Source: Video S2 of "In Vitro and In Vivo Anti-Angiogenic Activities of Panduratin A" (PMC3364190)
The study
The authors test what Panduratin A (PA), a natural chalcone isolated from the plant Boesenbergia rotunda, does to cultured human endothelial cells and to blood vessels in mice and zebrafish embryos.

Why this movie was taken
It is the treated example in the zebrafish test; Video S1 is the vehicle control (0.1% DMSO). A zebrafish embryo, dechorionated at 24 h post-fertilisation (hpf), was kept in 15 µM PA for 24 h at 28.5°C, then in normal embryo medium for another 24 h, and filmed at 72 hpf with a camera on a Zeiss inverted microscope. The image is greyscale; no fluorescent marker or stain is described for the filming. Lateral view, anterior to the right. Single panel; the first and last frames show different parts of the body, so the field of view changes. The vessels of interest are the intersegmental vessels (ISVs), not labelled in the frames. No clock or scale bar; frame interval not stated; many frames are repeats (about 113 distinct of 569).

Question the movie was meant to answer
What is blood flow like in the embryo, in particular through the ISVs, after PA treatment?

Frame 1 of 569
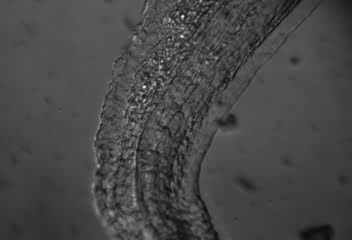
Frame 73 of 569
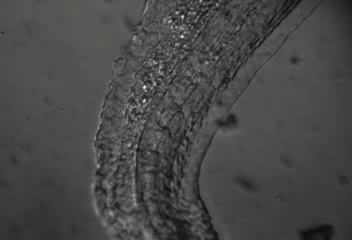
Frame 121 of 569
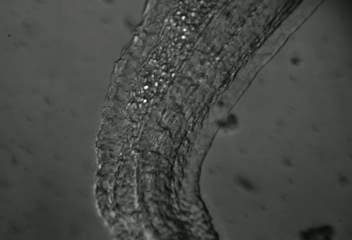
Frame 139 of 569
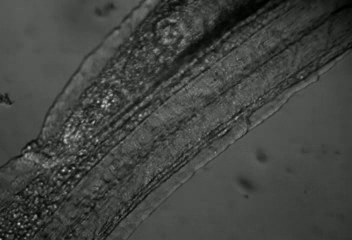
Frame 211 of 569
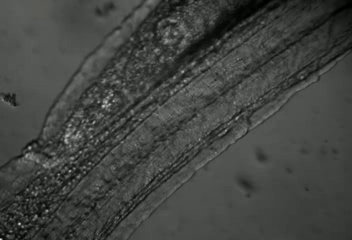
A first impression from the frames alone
The two ISVs that carry cells lie close together behind the vent, while earlier-forming trunk ISVs look silent. According to the notes, moving cells were found only in one tail ISV and in a second just behind the vent, one to two segments apart. Steady views of the trunk in front of the vent and beside the yolk showed none. ISVs normally sprout from head to tail. A drug added at 24 hpf that only blocked sprouting should therefore spare trunk vessels and hit tail vessels hardest. The visible pattern runs the other way. Possible explanations are failed lumen opening or regression of vessels already present, late recovery of tail vessels after washout, or locally higher pressure near the vascular turn. The sample is two vessels in one embryo, and focus differs between regions, so this is a lead and not a result.

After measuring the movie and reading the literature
Two tail vessels carry cells in opposite directions
In the one drug-treated fish embryo filmed, only two small tail vessels visibly carry blood cells, and cells creep away from the aorta in one and toward it in the other; the vessels both in front of and behind this pair look silent, so the film gives no evidence that older trunk vessels are hit harder than younger tail ones.

The first reader saw two cell-carrying intersegmental vessels (ISVs) close together behind the vent and none in the trunk, and asked whether the drug silences older trunk ISVs while younger tail ones flow.

The dorsal link that my own explanation needs was tested and not found: 11 of 11 lines between the two dorsal ends lie at noise. A venous outlet cannot be resolved. Everything rests on two vessels in one embryo; there is no second treated movie.

The observation holds. Motion maps show one ISV in the tail view and one in the vent view, and pan registration shows they are different, about 66 px apart, roughly two segments by the control spacing of 37 px if magnification is equal. The trunk in the vent view is silent, 0.71+/-0.09 against 2.22 at the vessel. A pasted-in copy of the signal was recovered at 11 of 11 trunk positions down to half strength but only 1 of 11 at a third, so faint or plasma-only flow is not excluded. The yolk view is too noisy. The control shows ISV flow in trunk and tail.

The interpretation fails. About 4-5 segments behind the pair are just as silent while the axial vessels there still flow. The open vessels are an island, not one end of a gradient.

In the tail view both vessels appear in the same frames and creep in opposite directions. Of 15 tracks in the caudal vessel, 7 run significantly toward the aorta, 1 away and 7 are undecided; all 6 at the dorsal end of the rostral vessel run away from the aorta, 4 significantly; 7 null paths gave none. Several tracks may be edges of one cell. Correlation agrees at lag 2 but is mixed at lag 1 in the caudal vessel. In the vent view alone the rostral vessel is less clear: 4 of 6 tracks run dorsally.

One supply and one return vessel would give this, and arteries and veins commonly alternate. With no dorsal flow seen, I lower the loop to about 50%; two unconnected vessels with cells pushed in and settling back get about 30%. The cause, whether drug, recovery, toxicity or chance, is untested.

The paper reports partial ISV flow loss in most treated embryos and shows this movie as its example, without position or direction in the passages read. Fig 9B arrows lie over anterior and mid trunk, with partial staining remaining. Nearest paper, PMC10794345: after VEGFR inhibition flow is lost more readily than vessels. What is left as new is one opposite-direction pair in one embryo.

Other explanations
1. Two unconnected, poorly lumenised vessels in which cells are pushed in and settle back. For: no DLAV motion, very slow creep, A signal ends abruptly dorsally. Against: steady one-way creep over 18 frames; view B shows faster passages at times. About 30%. 
2. Real head-to-tail reversal. For: trunk silence holds in view B; Fig 9B arrows lie over anterior to mid trunk. Against: 4-5 caudal segments equally silent; 1 embryo. About 10%. 
3. Some trunk ISVs carry cells out of focus or too faintly. For: one plane, detection fails at 33% strength. Against: aorta visible along view B; control anterior ISVs visible. 15-20%, can coexist with any of the others; plasma-only flow not excluded. 
4. Late recovery after washout: one time point, not testable. 
5. Pressure at the vascular turn: disfavoured, the turn is about 150 px caudal and segments nearest it are silent. 
6. General toxicity: may contribute (viability 74.6% at 72 hpf; curved tail), but axial flow is vigorous.

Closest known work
PMC3364190 (source, passages opened): same movie; ISV flow loss reported, not position or direction. 
PMC10794345 (passages opened), nearest: functional ISVs by video subtraction after VEGFR inhibitors; SU4312 given from 24 hpf and scored at 96 hpf; flow loss more sensitive than fluorescent vessel presence; arterial and venous ISVs equally sensitive. Differs: tail only because trunk pigment blocked scoring, no pairing of surviving vessels in the passages read. 
PMC6737902 (passages opened): ISV arteries and veins balanced 50:50 and tending to alternate on one side, in intact embryos. 
PMC8977097 (passages opened): DLAV gaps and lost lumen with low flow and VEGFR inhibition. 
PMC6294260 (not opened, abstract): ISVs become veins once joined to venous flow. 
Left as new: only the description of one opposite-direction pair in one PA embryo.

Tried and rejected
Same vessel twice: rejected by pan registration. Stage drift as the motion: rejected, opposite creep in the same frames and 0 tracks on 7 null paths. Trunk silence from lost sensitivity: rejected in view B down to half strength, not below, and not in view C. Soft patch in B as a third ISV: rejected as debris. DLAV flow between the ends: sought, not found. Lag-1 direction in the A vessel: mixed signs from jitter.

